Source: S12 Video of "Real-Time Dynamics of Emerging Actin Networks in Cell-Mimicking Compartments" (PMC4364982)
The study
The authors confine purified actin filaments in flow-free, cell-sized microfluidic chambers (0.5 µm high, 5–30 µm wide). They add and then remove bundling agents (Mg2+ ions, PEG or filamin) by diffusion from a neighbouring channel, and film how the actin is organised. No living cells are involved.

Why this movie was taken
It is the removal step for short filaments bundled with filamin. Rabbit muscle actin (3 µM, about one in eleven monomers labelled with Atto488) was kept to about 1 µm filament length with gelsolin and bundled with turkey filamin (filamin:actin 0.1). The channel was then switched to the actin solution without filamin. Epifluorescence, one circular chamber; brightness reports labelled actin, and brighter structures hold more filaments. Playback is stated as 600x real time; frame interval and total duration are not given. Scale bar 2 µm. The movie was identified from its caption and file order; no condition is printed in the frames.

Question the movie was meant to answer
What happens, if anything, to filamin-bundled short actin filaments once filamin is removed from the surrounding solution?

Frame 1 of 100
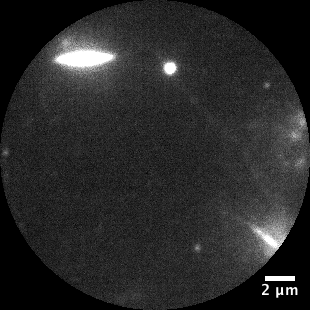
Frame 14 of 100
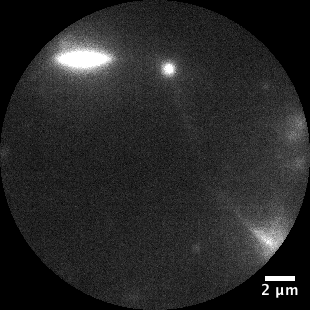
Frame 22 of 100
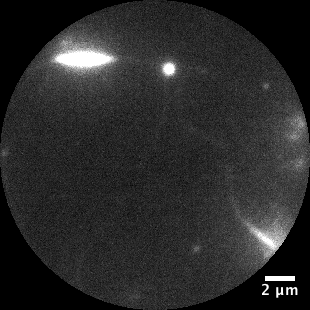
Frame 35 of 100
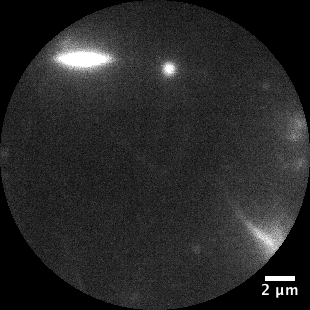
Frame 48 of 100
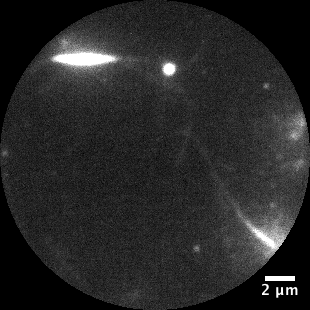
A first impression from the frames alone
The spindle becomes longer as well as narrower, and changes from a blunt tactoid to a tailed fibre. Seen: the outline narrows from about 1.6 to 1.2 µm by frames 37-48. By eye, its saturated length then grows from about 4.0 µm (frame 1) to about 4.5 µm (frames 94-100), with bright tails at both tips. The notes treat length as nearly constant. Inference: filaments may slide or rearrange along the axis as filamin bonds become sparser, so the assembly draws out instead of dissolving from its surface. Established: the shape of a liquid-crystal droplet depends on the balance of surface tension and filament alignment, so losing crosslinker could change its aspect ratio without much mass loss. Caveats: much of the apparent slimming and tip detail appears abruptly with a focus jump between frames 35 and 37, and the rising haze and brighter tails can push the saturation edge outward.

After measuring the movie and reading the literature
Actin spindle gains faint tails at both ends
In one film taken after the crosslinker filamin was removed from the surrounding solution, one dense spindle of short actin filaments looked narrower early on, partly through refocusing, and later gained faint tails at both tips without thinning further; where the tail actin came from was not tested.

What cannot be answered comes first. This is one spindle in one movie. There is no tracer for the tail actin, no matched chamber kept in filamin, no unsaturated data and no second short-filament removal movie. The mechanism is therefore untested.

The film shows a dense spindle of short actin filaments after filamin was withdrawn. The first reader proposed that it stretches, longer and thinner, as crosslinks fail. Late lengthening and tails are real in this spindle, at 2 of 2 tips, but narrowing and lengthening happen at different times.

Immobile specks show focus fading twice and recovering at frames 18 and 36-37, after which it is steadier. At matched focus, frames 1-3 and 37-45 give lengths of 3.77 and 3.85 µm. Afterwards length rises to 4.17 µm, or from 4.30 to 4.99 µm at a lower threshold, background corrected. The round dot does not widen, so haze is not the cause. The solid end moves mainly at the right.

Mid-body width goes from 1.45 to 1.21 µm before frame 45, partly in a refocus step, then is 1.18 µm, while the right shoulder widens. Halo light falls by about a third early and is flat later; the dot's ring does not fall. The early change could be actin loss, bleaching or a shifted focal plane.

Tails then grow: right signal 16.5 to 52, left 7.4 to 22, their faint fronts moving 1-2 µm. Sharp frames 1-3 lack them.

My preferred reading, about even odds, is that actin from solution joins the tips. The channel was returned to actin solution without bundler, and the body does not thin. Tails are also seen by eye in S9 with filamin present, so they do not require crosslink loss. Several results weigh against me. The right tail nearly doubles before haze rises, then slows while haze climbs; gelsolin caps should limit elongation; the lower-right bundle is not a clear replicate. Splaying remains possible. Sliding also does: an 8% stretch predicts only about 4% thinning.

The paper says filamin structures did not dissolve. Figs 2, 3 and 5 omit filamin removal, S1 and S2 Texts do not treat it, and tails are not mentioned. The nearest opened work, PMC9479110, shows fascin bundles of short filaments elongating with dim ends after actin is added. What remains is a single filamin case after withdrawal. A wash with actin of a second colour would decide it: new colour in the tails means addition, old colour means sliding or splaying.

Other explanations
(a) Filaments splaying or peeling from the body to form tails: 20%. For: halo loss comes first, and tails start before haze. Against: halo is flat while tails grow.
(b) Axial sliding of the original filaments as crosslinks thin (the first reader's idea): 15%. For: length rises. Against: mid-body width 1.21 to 1.18 µm and halo 43.2 to 42.5 are level, the right shoulder thickens, and narrowing precedes lengthening. An 8% volume-conserving stretch needs only about 4% thinning (1.21 to about 1.16), within reach of the error, so it is not excluded.
(c) Focus or display artefact: about 5% for tails and late lengthening (gradual within the steadier-focus segment), but the date of tail onset is uncertain because the right tail first steps up at the 35-37 refocus. About 50% for the early narrowing.
(d) Haze lifting a fixed threshold: rejected as the main cause (background-corrected length rises; dot diameter does not).
(e) Tactoid aspect ratio set by surface tension against elasticity: not testable with a clipped core; about 5%.
Remaining 5%: something else, such as loose filaments passing or trapped between tip and wall or tip and dot.

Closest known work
PMC9479110 (opened at passages) is nearest: preformed fascin bundles of short formin-bound filaments elongate with dim new ends after actin monomers are added. Same: short-filament bundles gain dimmer extensions. Differs: formin and profilin, one end only, and actin addition deliberate and identified. Left as new: one filamin case after filamin withdrawal, with tails at both tips, source of actin untested.
PMC4364982 (opened): source; reports only that the structures persist.
PMC11322001 (opened at passages): peptide-DNA tactoids whose aspect ratio depends on crosslinker type and amount; notes similar scaling for crosslinked F-actin tactoids. Differs: endpoint shapes, not actin, no withdrawal followed.
PMC8319318 (abstract only): anillin slides actin to maximise overlap, the opposite direction.
PMC9120485 (abstract only): shape relaxation of colloidal tactoids.
Remembered but not found by search: filamin-crosslinked short-actin tactoids as liquid droplets; a lead only.

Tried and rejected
First tail measurements used rows below the axis and were discarded (a check 'rtail'; a check R columns and 'halo above'). A first background-corrected length used rows off the spindle and gave nonsense; redone in a check. Integrated intensity of the body cannot be trusted because it is clipped at 255. Haze-lifted threshold and dot-diameter controls run. Lower-right bundle tried as a replicate: tip stronger at matched focus (y=212: 12.7 in 1-3, 40.7 in 37-45) but flat there afterwards and mid-ridge falls, so not counted. S6 unusable for length: bright area drops with focus, then 4494 to 1657 px over frames 41-89, which may be bleaching or loss; this shows that dimming in a filamin-removal movie need not mean spindle-specific loss. My first version said tail growth tracks haze; the binned values do not support that well and the claim is weakened.

